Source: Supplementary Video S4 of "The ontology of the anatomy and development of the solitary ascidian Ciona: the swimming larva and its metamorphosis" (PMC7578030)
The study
The authors combine time-lapse movies, confocal images of phalloidin-stained whole specimens and histological sections to build a standard staging table and anatomical dictionary for the sea squirt Ciona.

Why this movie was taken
It is a live reference record for the staging table. It shows untreated Ciona robusta (C. intestinalis type A) after in vitro fertilization, filmed with a digital camera on a microscope in a single colour view, with no fluorescent marker. The label at top left is the authors' stage number and name; the first usable frame reads "st.1 fertilized egg", the last "st.38 early juvenile II". Stages 1-26 were kept at 18 °C, later ones at 20 °C. The methods give one image every 3 to 10 min for 7 days, with food from 3 days after fertilization. No clock or scale bar is visible in the two frames seen. Whether the same individuals are followed throughout is not stated.

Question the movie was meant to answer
What changes in outer form and behaviour can be seen in living Ciona, and can they be used to tell stages apart?

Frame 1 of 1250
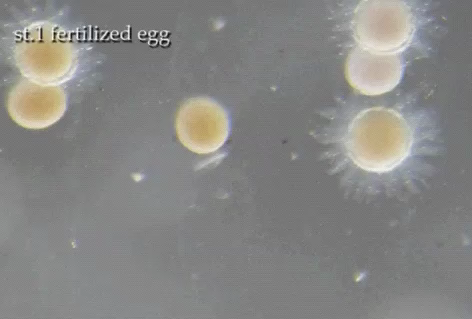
Each *Ciona* embryo here is still a single, yolk-rich cell at the start of building a tadpole larva that will later settle and become a filter-feeding juvenile. Three eggs keep their maternal coat, in which long, vacuole-filled follicle cells radiate like a corona from the chorion, the clear envelope around the egg. Three others lack the corona and look naked, probably because their chorion was removed, though loss of the follicle cells alone could look similar here.

From other work, sperm entry triggers calcium waves, completion of meiosis and an actin-driven contraction of the egg cortex. With later microtubule-based movements, this carries mitochondria-rich myoplasm and maternal determinants toward the future posterior, biasing which cells become tail muscle. First cleavage follows about an hour after fertilization at 18 °C.

No treatment is being tested; the movie asks whether outer form and behaviour alone can mark stages from egg to juvenile. At present the eggs are rounded and opaque, with no cleavage furrow, which fits the one-cell label. Fertilization itself rests on that label, since no sperm, polar bodies or pronuclei can be resolved. The slight flattening of one naked egg might reflect cortical contraction, but contact with its neighbour or viewing angle could also explain it.

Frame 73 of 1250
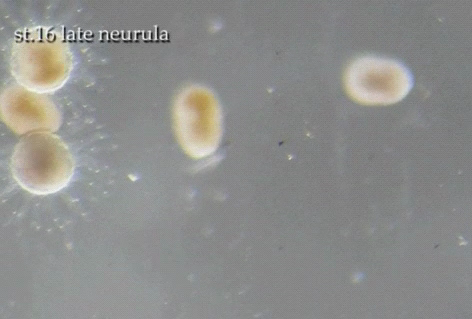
The embryos have gone from one cell to late neurulae, first cutting the egg into smaller cells, then folding and stretching the sheet they form. Cleavage came without growth: the naked embryos pinched into two, then four bulging blastomeres, then became a knobbly 16-cell ball whose outline smoothed as cells became smaller. Such freely bulging blastomeres support the earlier guess that these embryos lack a chorion.

From the initial gastrula label, the central naked embryo flattened and dented on one side, was flattest around early gastrula, then rounded up again during mid-late gastrula. This is consistent with endoderm folding inward and the dent closing over. In other work, actomyosin first constricts the endoderm cells' outer surfaces, then shortens the cells to bend the sheet. The naked embryos then lengthened into ovals, with a paler rim around a darker, probably yolk-rich interior. Early notochord convergence and neural folding probably contribute, but neither notochord nor neural tube closure is resolved.

The chorion-enclosed embryos keep a round outer outline, making their stage harder to read. Five embryos remain in view, and the coated ones shifted position, so not every individual can be followed.

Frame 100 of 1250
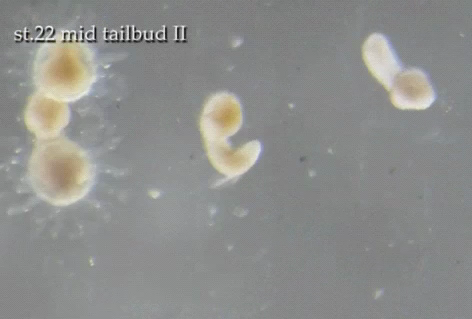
The embryos have divided their body into trunk and tail, the basic plan of the swimming larva. A waist appears in the naked embryos around initial tailbud. The tail then lengthens and narrows while the trunk rounds up, keeping the darkest tissue, probably yolk-rich endoderm.

In other work, the 40 notochord cells, which have stopped dividing, crawl between one another into single file. Lengthening therefore comes from rearrangement rather than growth, with muscle and epidermis extending alongside. This fits the earlier suggestion of notochord convergence, although no individual cells are resolved.

By mid tailbud II the central embryo's tail is strongly hooked. Stronger actomyosin contraction on the notochord's ventral side is known to bend *Ciona* tailbuds ventrally and probably acts here, but rotation may have exaggerated how suddenly the hook appeared. The upper chorion-enclosed embryo shows a notch, consistent with folding inside its coat. The naked embryo between the coated ones looks round only because its trunk is what shows: it first stretches toward one coated neighbour, then a narrow tail leads from the trunk and disappears against that neighbour's coat.

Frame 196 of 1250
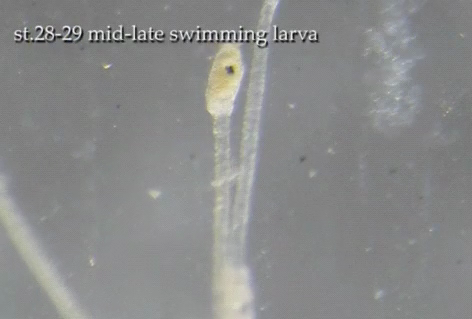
The embryos have become larvae with a sensory head and a long swimming tail. Through the late tailbud stages the tails lengthened and thinned, and cross-bands appeared along the axis, consistent with notochord cells now in single file, as the earlier note proposed. In other work, these cells then secrete fluid pockets that merge into a tube, stiffening the tail against its muscles; that lumen is not clearly resolved here.

The trunk stretched from round to oblong, and a pointed front on one larva probably marks developing adhesive papillae. A dark spot intensified in the central trunk as melanin accumulated, probably in the gravity-sensing otolith, the light-sensing ocellus, or both.

The coated embryos hatch one after the other at the hatching label. The lower one goes first, leaving a cloud of coat debris with a long, straight larva lying across it while the upper coat is still intact; soon the upper coat is also a loose cloud. The escape itself falls between views. The naked embryo's tail grows out past the lower coat and, once that coat is gone, is seen whole, confirming that it had been hidden there. Sharp tail kinks eased around this time, and larvae then shifted position, consistent with muscle activity, though individual beats are not resolved.

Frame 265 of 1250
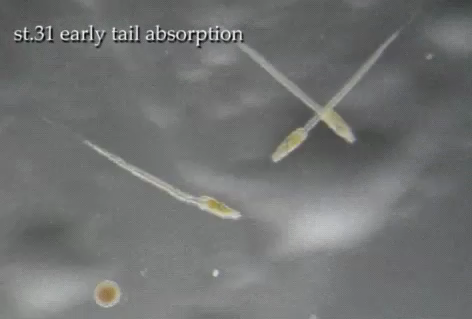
The larvae are exchanging free swimming for attachment, and one is now starting to dismantle its tail. During adhesion, several trunks stay with their front ends against one surface while their tails swing to new angles. This suggests that papillae, the sensory-adhesive organs suspected earlier, hold them. The tail muscle probably still works: some tails blur or bend, and one larva passes by with its tail strongly curled, although water movement could also swing attached tails. Attachment is not yet final for all, since one larva has left its place by the last adhesion view.

In other work, papillary neurons sense contact, and after roughly half an hour of sustained adhesion, signalling involving GABA and GnRH commits the larva to metamorphosis [PMC12176390]. A wave of apoptosis then runs from tail tip to base while contracting tail tissue is drawn into the trunk [PMC10923776].

The early absorption view cuts to another field, so these may be different larvae. Their tails are still long, but in one a faint thread extends clearly past the dense tip, probably tunic left empty as tissue withdraws; its neighbours' tails simply taper, so they show no sure retraction. The start of retraction itself was not captured.

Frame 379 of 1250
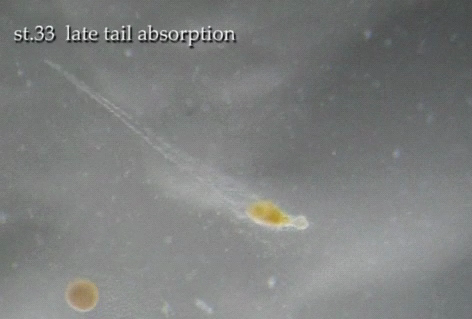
The larva has pulled its tail tissue into the trunk, converting a swimming organ into material it can break down. The dense tail is still long in early absorption, shrinks to a stub behind the trunk by mid absorption, and is gone by the late label. Most withdrawal is therefore a brief phase, roughly the 25 frames from 286 to 310, followed by little further change in the trunk.

A faint, collapsed sleeve stays behind, supporting the earlier reading of empty tunic, the extracellular coat containing cellulose. In other work, actomyosin contraction of the tail epidermis helps drive retraction [PMC10923776], and notochord, muscle and nerve cord crumple into the posterior trunk; those tissues are not resolved here.

The sleeve keeps swinging while the front end stays put, consistent with firm attachment. Since it no longer holds visible muscle, water probably moves it, which weakens the earlier inference of muscle activity from swinging tails. In front, a clear knob now stands out on a narrow neck, probably the adhesive region remodelling into the stalk.

Other larvae appear at a different place in almost every early view, with their tails intact, and then leave. They are therefore not anchored, and only the one that stays put is seen absorbing its tail, which fits adhesion coming first.

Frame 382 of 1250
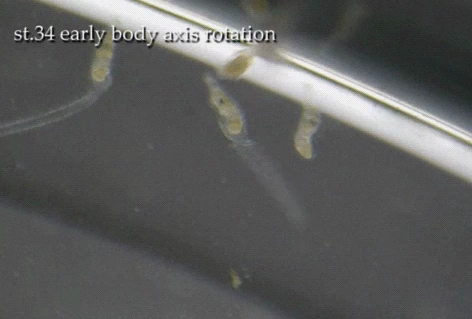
The juveniles are now entering body axis rotation, the reshaping that turns an attached larva into an upright filter feeder. The movie cuts to several other animals at a bright edge, so the switch from a compact, opaque trunk to longer, more translucent ones is not a change seen in one individual.

In other work, growth and tissue rearrangement turn the trunk's organs by about 90° relative to the attachment point, bringing the future siphons to face away from the substrate. That turn is not yet visible: the trunks still run roughly in line with their attached front ends.

A dense mass fills the rear of each clearer trunk, probably the crumpled tail tissue awaiting breakdown. The central animal keeps its dark sensory pigment. Two juveniles still trail empty tunic, but the right-hand one shows none, perhaps because it shed its outer tunic, although focus or angle could hide it.

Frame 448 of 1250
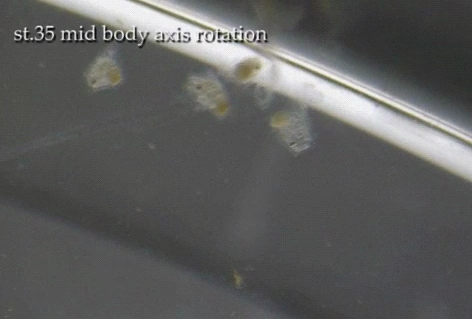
The juveniles are now visibly rotating their body axis, and two have cast off the empty larval tunic first. The left and central sleeves detach early; one drifts away while the other lingers nearby with a frayed open end. This supports the earlier suggestion that the right-hand juvenile had already shed its own. In other work, only the outer tunic layer is lost, while an inner layer stays as the juvenile's coat.

The right-hand juvenile turns first: its dense tail remnant begins farthest from the attachment, moves to the flank, then comes to lie nearer the substrate as clear trunk takes the far end. The left one follows later, with its sensory pigment now facing outward. The central trunk shortens and then broadens, but its turn is less clear, perhaps because of viewing angle.

Unequal growth and rearrangement on the two sides of the trunk probably drive this, freeing the future siphons to face open water. The trunks also clear, probably as yolk is used and internal cavities expand, while the remnant remains compact.

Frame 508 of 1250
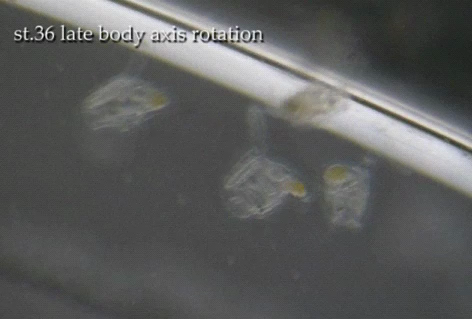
The juveniles are completing their rotation while the trunk expands into the hollow body of a filter feeder. The central animal's turn, unclear before, now shows: its tail remnant moves from the far end to project from the flank, as clear trunk comes to face open water. A pale stalk lengthens behind it, supporting the earlier reading of the attachment knob as a future stalk. The right-hand remnant only shifts back and forth near the substrate, probably from swaying or twisting.

The view jumps to higher magnification early on, but the trunks then keep enlarging while the spacing between animals changes little. Since larval yolk is the likely supply, fluid filling the pharynx and surrounding cavities probably contributes more than added tissue. Fine bands emerging inside the clearer trunks are probably pharyngeal and gill-slit walls; ciliary beating is not resolved.

The left remnant shrinks by roughly 40% after the magnification change, consistent with breakdown and recycling of larval tissue, though turning could hide part of it. The central remnant looks smaller mainly because the trunk expands around it, and the right-hand one stays bulky. Sensory pigment becomes harder to see, perhaps through tissue displacement or focus.

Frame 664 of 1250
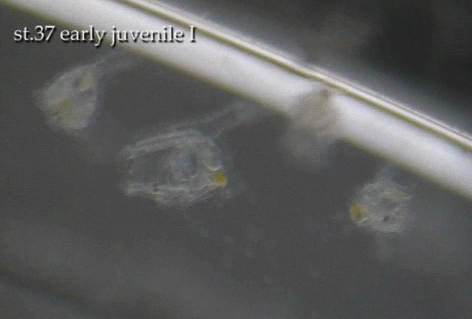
The juveniles have finished the main rotation and are now building a working filter-feeding body on a flexible stalk. The central trunk keeps expanding away from the attachment, and its walls become straighter and more box-like around a clear interior, probably the enlarging pharynx. Bands and a rounded fold near the remnant are sharper, consistent with pharyngeal walls and developing gut, but neither open siphons nor feeding can be confirmed.

The central stalk grows somewhat longer and leans as the trunk moves steadily to one side, while the right-hand juvenile swings back and forth and reveals a stalk of its own. Water movement or body-wall muscle could drive this.

The central tail remnant no longer projects from the flank; it shrinks and sits close against the enlarged trunk. The right-hand remnant, earlier still bulky, also looks smaller, though viewing angle contributes. Both fit continued recycling of larval tissue, in other work partly by phagocytic blood cells. The left juvenile ends with two dense patches, possibly remnant and stomach.

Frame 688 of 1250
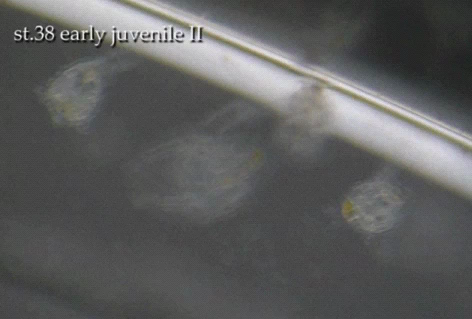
The juveniles now look organised for filter feeding, and they may be passing waste. In a clearer middle stretch, the central juvenile's far end forms two raised corners with a concave edge between them, probably the oral siphon rim seen in profile. A shoulder on its flank may be an atrial siphon, the outflow opening. Near the stalk, a sharp rounded loop is probably stomach or intestine, strengthening the earlier gut reading. The small dense patch beside the loop sits where the tail remnant did, so it is probably that remnant.

Late in this stretch, a fragment appears at that flank shoulder, then lies clear of the body and farther away; others appear around the left juvenile. In *Ciona* the anus empties into the atrial cavity, so these may be faeces, but drifting food or shed tunic could look similar. Ciliary pumping is not resolved.

The stretch is probably out of time order. The neighbours look almost the same just before and just after it, while within it the animals hang differently and the patch is smaller. It therefore shows what these juveniles can look like, not what they did between the two dim views. The central animal ends blurred, so its fainter organs do not mean loss.

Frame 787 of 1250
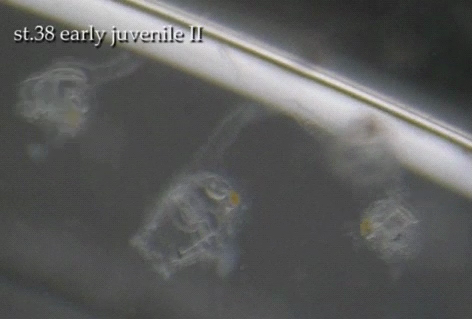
The juveniles now maintain a stable filter-feeder layout, and repeated release of material near the body openings strengthens the case that they are passing waste. Once the central animal is back in focus, its open, two-cornered far end persists, supporting the oral siphon reading. A pale mass appears at the flank shoulder, then breaks into fragments that lie clear of the body. A second mass later forms at the same shoulder, stands off it and is there again at the end, and another clump lies by the left juvenile. In other work, cilia of the gill slits drive water in through the oral siphon and out through the atrial ones, carrying faeces with it. Mucus or trapped food could look the same, and no current is resolved.

The central trunk swings early to hang farther from the substrate on a longer-looking stalk, then settles. Stalk growth probably contributes, though tilt could exaggerate it.

A small pigmented patch stays just outside the rounded gut loop. It holds the position of the tail remnant and becomes modestly smaller, so it is distinct from that loop and is probably the remnant, still being reduced slowly. Focus and angle may account for part of the change. The left and right juveniles mainly turn or sway.

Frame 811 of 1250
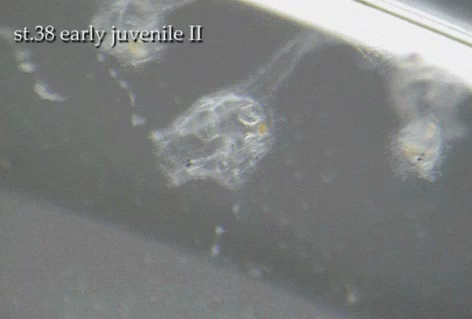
The juveniles are probably egesting waste as mucus-bound strings, the strongest sign yet that food is passing through the gut. The left juvenile's clump stretches into a strand that still seems joined to its body. The central animal's pale mass stays at the flank shoulder, then stands off it as the trunk tilts. After a jump in lighting and framing, that mass is gone and beaded strings lie beside the left juvenile and beyond the central animal's shoulder. This view continues the bright stretch seen earlier, which therefore belongs just before it; there a fragment appeared at the shoulder and then moved away, so release into the water is the likely sequence. In other work, *Ciona* faeces are a winding mucus cord wrapped in a transparent membrane [PMC6109156], and the atrial outflow expels them. Shed mucus or drifting food remains possible.

Dark specks sit between the central animal's oral rim and its presumed atrial shoulder, where the juvenile brain forms, so they are probably larval ocellus or otolith pigment that persisted through metamorphosis. The trunk now looks rounder, perhaps from body-wall contraction or turning, but the jump prevents judging growth. The separate pigmented patch, probably tail remnant, persists beside the gut loop.

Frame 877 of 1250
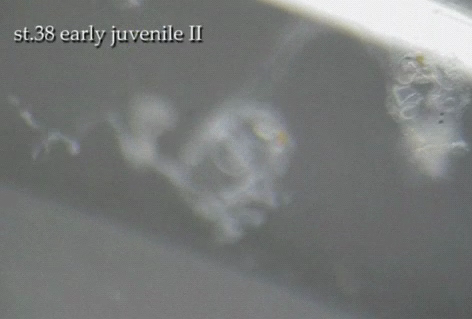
The central juvenile is probably drawing water in through its oral siphon, and a neighbour's waste seems to be catching there. A beaded string that starts away from the body reaches one corner of the oral rim, then thickens into a pale, two-lobed clump that stays attached. In other work, gill-slit cilia power such inflow. The animal could instead be rejecting mucus through this opening, and no flow is resolved. Not all expelled-looking material near a juvenile is therefore its own faeces. On the opposite flank, beyond the presumed atrial shoulder, separate fragments gather into a clump, which better fits atrial outflow.

As the trunk turns, a finely striped oval appears in its clear interior, probably the gill-slit wall seen more face-on. The pigmented patch now lies at the end of the curved gut, but it keeps the place the tail remnant has held beside the loop, so its new alignment more likely reflects the turn than a different identity.

Finally, focus shifts to a right-hand animal with slit-like outlines, probably gill slits, and two dark specks. A pale mass beyond it may be a second, overlapping juvenile.

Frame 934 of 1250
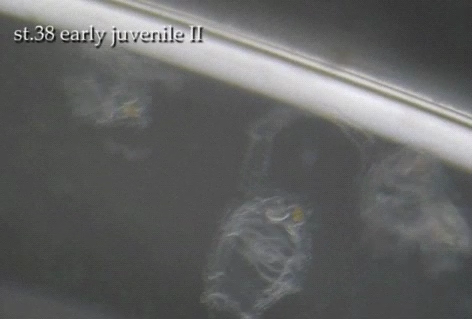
The juveniles continue as filter feeders, and the central one probably contracts its body wall and re-expands while its trunk swings to hang more nearly in line with its stalk. Its trunk shortens and rounds, then lengthens again with a broad oral end. In other work, ascidian muscle contraction expels water and clears the pharynx, and the body then refills; turning could also explain part of this change. Streaks along the flank may be longitudinal muscle, but individual fibres are not resolved.

With focus restored, curved parallel bands cross the clear trunk, strengthening the gill-slit reading, though ciliary movement remains invisible. The stalk has paired walls around a clear core, consistent with tunic and epidermis enclosing a blood-filled space.

The pigmented patch stays beside the curved gut, and the left juvenile has a similar one. Every juvenile carried a tail remnant through rotation, so a matching patch in each is expected if these are what is left of it. The clump at the oral rim is gone after the view change, but its removal was not captured. A strand and later fragments near the left juvenile fit continued egestion.

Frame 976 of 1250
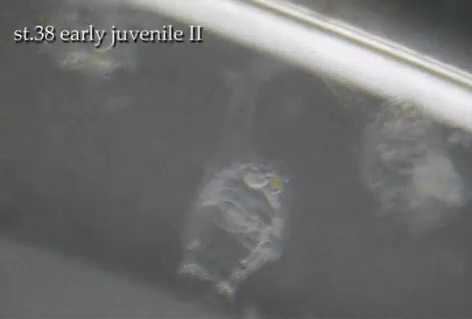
The central juvenile keeps its filter-feeding posture, hanging in line with its stalk, and a fragment beside the presumed atrial shoulder fits continued egestion. Curved gill bands still cross its trunk, and the first and last views of this posture are almost the same.

Between them comes a stretch that is probably out of time order. The trunk suddenly lies sideways on a bent stalk, pigmented flecks and dense pigmented masses surround the animals, and then all of this is gone again. Such a return to nearly the same picture means the stretch belongs to another time; it should not be read as one swing or as clearance of food.

It is still informative anatomically. A long, double-edged bar runs along the flank opposite the presumed atrial shoulder, probably the endostyle, the ventral groove that in other work secretes the mucus net that traps food [PMC6109156]. The flank streaks I earlier suggested were muscle may have been partly this. A comb of nested curved bars in the right-hand group looks like gill-slit walls. The flecks may be algal food, although faecal pellets could look similar. The rounded gut loop looks faintly tinted there, consistent with ingestion, but capture and swallowing are not resolved.

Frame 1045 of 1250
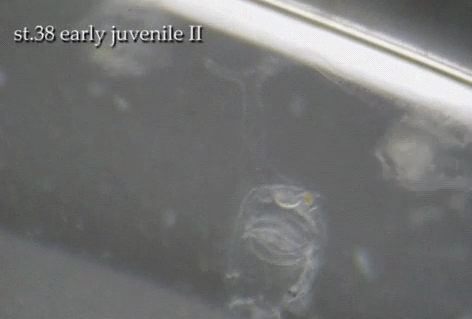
The central juvenile keeps its filter-feeding layout while bending on its stalk, and its turning lets the gill wall and gut be read better. As the trunk swings out of line, back and out again, its crosswise bands become a stack of pointed, lens-shaped outlines. These are probably elongated gill slits, whose cilia in other work drive the feeding current; the changing band shape here reflects viewing angle more than growth.

A pale strip runs from beside the pigmented patch toward the atrial shoulder. It may be intestine leading to the atrial cavity, or the oesophagus leading from the pharynx to the gut loop; empty, the two cannot be told apart. The patch keeps its size beside it. A fragment briefly beside the shoulder fits egestion, though drifting debris is possible.

Between atrial shoulder and oral rim, the dark specks persist, supporting retained larval pigment. The trunk ends farther from its attachment, so the stalk probably lengthened, by growth or relaxation. Its base flares where it anchors. The right-hand animals swing and turn, hiding their slits.

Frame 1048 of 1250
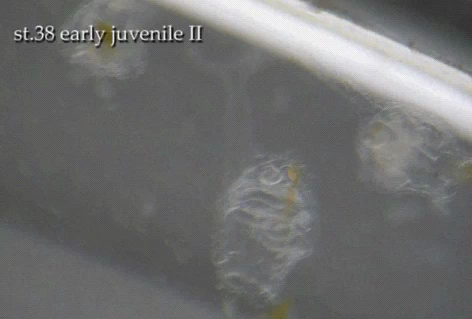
The juveniles probably now carry pigmented food, the clearest sign so far that they are feeding. In the central animal, a pigmented line crosses the gill bands inside the pharynx and runs up to the patch beside the rounded gut loop, while the loop itself is still clear. In other work, the mucus net is rolled into a single cord along the dorsal pharynx and carried back through the oesophagus to the stomach [PMC6109156]. A line pigmented before the presumed stomach fits such an incoming cord better than waste leaving through the intestine, but one view cannot show direction. Pigment also stands out in the left juvenile and in the right-hand group, as expected if they share a food source such as algae. A similarly pigmented mass lies just beyond the central animal's oral end, but it could be food, rejected mucus or a neighbour's faeces.

The central trunk sits nearer its attachment, with a narrower oral end and crowded gill bands. Muscle contraction probably contributes, favouring relaxation over growth for part of the earlier stalk lengthening, though tilt remains possible. Lighting and focus change abruptly, probably at a cut, so neither capture nor its speed is shown.

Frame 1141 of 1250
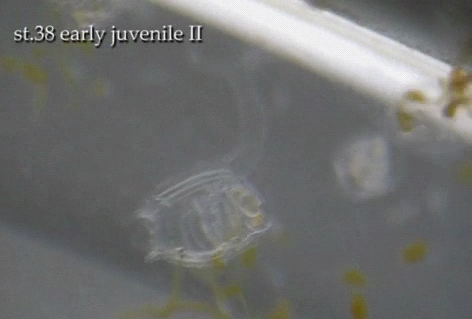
The central juvenile now shows the whole passage of food through its gut. Soon after the pigmented line appeared, pigment arches over beside the patch and fills the rounded loop. A continuous pigmented cord then runs from the oral end through the pharynx into that arch, as expected for a mucus food cord entering oesophagus and stomach. A dense bolus leaves the loop by another path, moves along the opposite limb to the atrial shoulder and emerges as a pellet. This confirms that the loop is stomach and the exit limb intestine.

The cycle repeats: at least three boluses pass before smaller ones follow, and between them the stomach pales almost completely once. First filling to first pellet takes about 20 frames. Loose pellets and a branching pigmented film collect beside and below the body.

The separate patch keeps its place whether stomach and oesophagus are full or empty, so it is not gut contents; its history makes retained tail remnant most likely.

A right-hand juvenile shows a filled bulb leading into a winding pigmented line that ends in dense masses on the substrate. A pale double outline remains where pigment has passed, which could be intestine wall or the transparent membrane around *Ciona* faeces [PMC6109156]. A pale neighbour separates from this group, supporting two juveniles.

The central trunk finally swings sideways on its bent stalk, bringing crosswise gill bars and the presumed endostyle back into view.

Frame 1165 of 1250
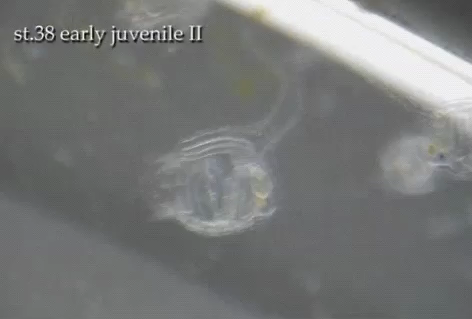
The central juvenile keeps processing food while its trunk changes from box-like to rounded, probably as body-wall muscle and the water held inside reset its shape. Its stomach fills strongly with pigment once more, pales, regains a faint tint and ends mostly pale, with no new bolus seen leaving. Fewer pigmented boluses now fit a dwindling food supply, although cuts may hide some. The patch, probably tail remnant, persists throughout.

The sideways posture, fleck pattern and pigmented debris on the substrate match the stretch seen out of place earlier, which therefore belongs here. Its endostyle, gill comb and faint gut tint come from an animal that had already fed.

By the end, several parallel lines curve along the endostyle flank, and the crosswise gill bars enclose broader, darker lens-shaped spaces. Turning probably brings the endostyle and gill slits more face-on; shortening of the flank could also bow them, so new slit growth cannot be inferred.

The right-hand juvenile exposes a fan of nested curved outlines, supporting its gill-slit reading, before swinging partly away. Waste strands and pellets around the animals largely disappear across abrupt view changes, perhaps through water exchange; their removal was not captured.

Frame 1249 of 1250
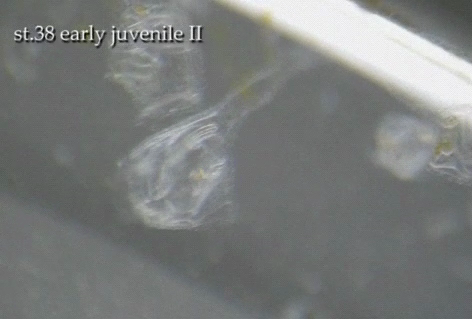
The central juvenile ends the movie as an established, flexible filter feeder, turning on its stalk while its organs keep the same basic layout. Its trunk swings closer to the neighbouring juvenile and twists. The endostyle lines bow into a tight arc, the gill slits lose their face-on lens shapes, and the gut loop and pigmented patch shift inward together. This supports viewing angle, rather than new slits, as the cause of the earlier change.

Midway through the turn, two sharp corners frame an open oral siphon while another point projects near the gut, probably the atrial siphon. The trunk then looks longer, with streaks converging on the stalk, probably endostyle edges and longitudinal muscle; relaxation or tilt could explain this. The stomach loop fades from faintly tinted to pale without strongly refilling, so little pigmented food is arriving, while the patch persists, consistent with tail remnant not yet fully resorbed. A brief row of pellets outside the body fits egestion but could be drifting.

The neighbour extends into view with gill-like bars, suggesting a similar body plan. Outer form separates the major stages well, but posture blurs finer juvenile distinctions.

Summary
*Ciona* builds a tadpole that finds a settlement site, then remodels it into a stalked filter feeder. No clock is visible, so times are frame numbers. Between frames 1 and 73, eggs cleaved without growing and folded into neurulae. By frame 100, trunk and tail were distinct, with tail lengthening probably driven by notochord cell rearrangement. The two coated embryos hatched in turn, the lower by 157 and the upper by 160, and by 196 larvae had melanin pigment and long tails.

Larvae attached between 202 and 265. An attached one withdrew its tail tissue mostly between 286 and 310, leaving an empty tunic, while unattached neighbours kept their tails. After a cut to other animals, juveniles shed tunic and rotated (382–508), turning the future siphons toward open water, then expanded their trunks on stalks. An oral siphon, a probable atrial siphon and a gut loop were laid out by 688–787. Gill slits were readable by 1045 and the endostyle by 1141. From 1048 to 1141 pigmented food was seen entering the stomach along a cord, leaving through the intestine as boluses and emerging as pellets, several times over. The last frames mainly show bending and turning on the stalk.

Two stretches are out of order: 667–685 belongs just before 811, and 955–973 belongs with 1147–1165.

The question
Partly answered. Outer form separates the major stages well: round egg (frame 1), late neurula (73), tailbud (100), pigmented larva (196), late tail absorption (379), rotating juvenile (382–508) and siphoned juvenile (688 onward). Behaviour adds hatching (157–160), attachment (by 265), body contraction, feeding and egestion (1048–1141), but tail beats and ciliary flow are too fast to resolve.

Finer divisions are less secure. The chorion hides shape in coated embryos, neighbouring juveniles rotate at different times, and posture alters the apparent trunk and gill shape within stage 38 (1045 versus 1249). Cuts change the individuals and magnification, and the misplaced stretches, one of which carries the change from the stage 37 to the stage 38 label, mean the film order cannot time that boundary. Because the authors' labels are on screen, this is not a blind test of staging.

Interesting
Two juveniles shed their larval tunic before visibly rotating (382–448), and the third, already without one, turned first. Shedding might release a mechanical constraint, or both could follow a shared signal. The order is fairly clear, but three animals cannot show cause. Removing the tunic early, or blocking its shedding, and timing rotation would test this.

The central juvenile passed food in separate boluses: at least three left the stomach between 1063 and 1108, and it was almost empty in between (1093). Stomach or intestine may release food in pulses, or feeding itself may be intermittent. I am confident of the route and the batches, but not of the cause. A steady supply of fluorescent algae, imaged continuously in a held animal, would separate these.

The pigmented patch beside the stomach can be followed back to the tail remnant that projected from the trunk (454). It lost about half its area by roughly 811, then changed little to 1045, and stayed whether the stomach was full or empty. Retained remnant is therefore most likely, perhaps with a pigmented residue that resists breakdown; changes in lighting limit the sizes. Labelling larval tail muscle or notochord with a photoconvertible protein would show what remains in it.

